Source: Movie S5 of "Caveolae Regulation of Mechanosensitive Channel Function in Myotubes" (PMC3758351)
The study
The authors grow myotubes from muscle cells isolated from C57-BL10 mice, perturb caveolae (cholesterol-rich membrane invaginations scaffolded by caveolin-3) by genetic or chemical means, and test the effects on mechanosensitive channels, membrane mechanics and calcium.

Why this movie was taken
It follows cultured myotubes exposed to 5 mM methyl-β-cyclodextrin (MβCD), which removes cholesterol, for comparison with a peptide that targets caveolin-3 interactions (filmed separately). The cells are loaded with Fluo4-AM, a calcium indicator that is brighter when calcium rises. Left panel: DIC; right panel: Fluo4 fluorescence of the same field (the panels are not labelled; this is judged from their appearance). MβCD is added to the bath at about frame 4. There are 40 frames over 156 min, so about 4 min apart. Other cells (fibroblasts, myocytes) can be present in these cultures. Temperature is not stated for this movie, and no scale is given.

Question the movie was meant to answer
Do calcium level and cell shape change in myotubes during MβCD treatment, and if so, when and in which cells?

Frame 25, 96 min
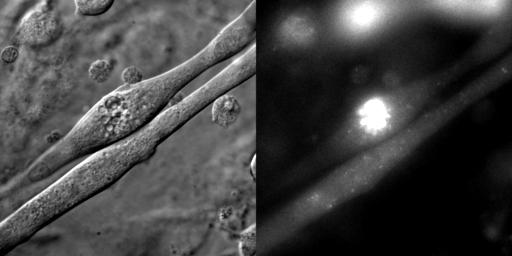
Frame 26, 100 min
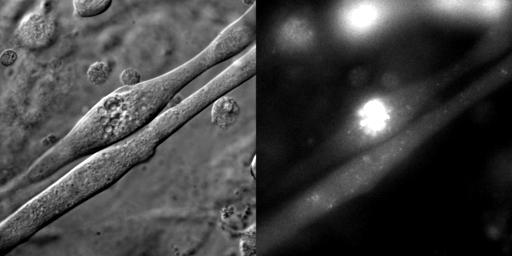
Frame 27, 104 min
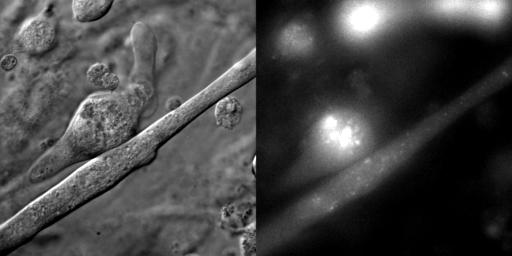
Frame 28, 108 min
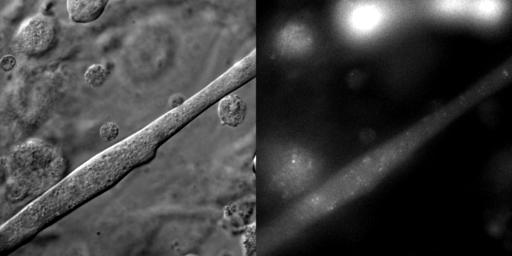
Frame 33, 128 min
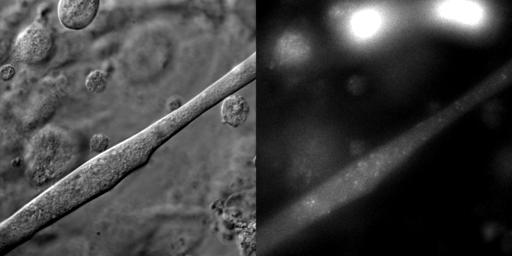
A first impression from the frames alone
Recoil leaves a club-ended, dye-poor process that may be an emptied membrane sleeve. Seen: at 104 min the long upper arm is gone. A smooth finger with a rounded tip projects from the balled body at an angle to the former axis, with a looped or folded contour at its base. It has almost no Fluo4, although the adjacent body is bright, and by 108 min it is absent. Inference: cytoplasm may have drained or been squeezed into the body while excess plasma membrane stayed as a tube or bleb. Membrane area must go somewhere when a stretched cell shortens, and caveolae are thought to help buffer area (established idea). If cholesterol loss weakens that buffering, surplus membrane could appear as a large process. An ordinary bleb, or an arm lying out of focus, remains possible.

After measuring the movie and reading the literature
"Dye-empty" muscle-cell finger explained by cell motion
In one frame, a smooth finger does stick out of a collapsing muscle cell, but it probably looks empty of dye only because the cell moved between the two pictures that make up that frame; a faint dye band as wide as the finger lies where the cell had moved to.

First, what cannot be tested: there is no untreated time-lapse, no membrane or volume label, and the passages read give no channel order or delay. So neither what fills the finger nor whether MβCD causes it can be settled.

A stretched myotube suddenly lets go. At 100 min it is spindle-shaped; at 104 min it is a ball with a tail, and at 108 min a rounded remnant at the left edge. The 104-min DIC picture catches the recoil: the upper arm is gone and a smooth, round-tipped finger about 20 px wide stands up from a folded base. That part is right, but it is one finger, in one frame, on 1 of 2 myotubes seen to collapse.

The key claim, that the finger holds almost no calcium dye, does not hold. It overlays two panels that show the cell in different places. Over the previous 25 steps, DIC and Fluo4 of this cell move together within 1 px every time. In frame 27 the fluorescent core jumps to (84,136), spanning x 59-110, while the DIC body still spans about x 62-137. Dye lies over empty background to the left and is low over the right part of the DIC body. Static objects stay in register to 0-2 px. The simplest reading is that the cell slid some 25 px between two exposures (inference). Under the DIC finger the dye excess is about zero; 24-28 px to the left lies a band of finger width, 8-10 levels high against frames 28-30. The same fit finds fingers injected into null pairs in 24 of 24 cases. The intact arm stood only 12-17 levels high.

Against this: the band drops to 4.9-6.9 when compared with frame 31, and null pairs reach 6.2 close by, so part may be background change. The displacement alone still removes the evidence for an emptied sleeve.

The finger is most simply the recoiling arm or a bleb-like store of surplus surface. Rapidly rounding cells store excess surface in bleb-like protrusions, and stretch-released cells form tubules with or without caveolin-1. A neighbour carries a smooth lobe in frames 1-3, before MβCD; the second collapsing cell leaves a round sac; peptide-treated cells form large spheres.

The paper reports that some MβCD myotubes were disrupted without releasing much membrane; the text and the figures opened (1, 4, S8) do not show a finger.

Verdict: process real; its dye-poor look is probably an artefact of sequential exposure; sleeve unsupported.

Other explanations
1. Emptied membrane sleeve (about 8%). For: smooth, granule-free in DIC; the displaced band is weak. Against: the panels cannot be overlaid in this frame; a displaced band exists; a neighbouring cell has a granule-free lobe before the drug.
2. Ordinary bleb or bleb-like protrusion with dilute, organelle-free cytosol (about 50%, compatible with the best explanation). For: smooth contour, rounded tip, known after rapid rounding. Against: long finger, not a sphere.
3. The thinned former arm swung round and kinked (about 40%, also compatible). For: similar width, looped base, appears as the arm vanishes. Against: less granular than the arm.
4. Arm out of focus (about 2%). Against: crisp DIC edges.
5. Granules shifted inside a stationary body, no motion between exposures (about 7%). For: the core changes shape. Against: Fluo4 outside the DIC outline, an attached particle shifted by eye, and the band all agree with whole-cell motion.
6. MβCD-specific loss of caveolar area buffering: untested; one cell and no untreated time-lapse.

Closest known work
Nearest, PMC4807848 (opened): rapidly rounding CHO cells keep their surface area and store a several-fold excess in bleb-like protrusions within about 30-60 s. Same: surplus surface after sudden rounding. Differs: mean protrusion radius 0.25 µm, no cholesterol removal, not muscle. What is left as new: one large finger on one MβCD-treated myotube in one frame, with contents unknown.
PMC4490354 (opened): stretch release makes membrane reservoirs and tubules passively, equally in caveolin-1 knockout cells. Same: surplus area becomes tubules. Differs: micron-scale structures in attached cells.
PMC4392612 (opened): MβCD on adult mouse fibres moves Cav3 without affecting membrane integrity. Differs: no such process in the passages read.
PMC2788708, PMC6488599 (not opened): caveolae as membrane reserve; CAV3-mutant myotubes cannot buffer tension.
PMC3758351 (source, opened): clear sacs after A-CSD3.

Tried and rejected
Reading Fluo4 at the DIC position: rejected once the panels were seen to disagree. DIC texture centroid: contaminated by the lower myotube. Phase-correlation drift: false -30 px for pairs 24-29 and 25-29, discarded. Two-dimensional mask search: its peak (-21,+15) is partly set by the flank cut-off and is not used as evidence. DIC tracking of the vacuole cluster from 26 to 27: correlation 0.38 and an implausible match, not used. Mismatch in the second collapsing cell: Fluo4 core moved (-8.6,+5.0), DIC match (-5,+3) at correlation 0.57, too weak to decide.

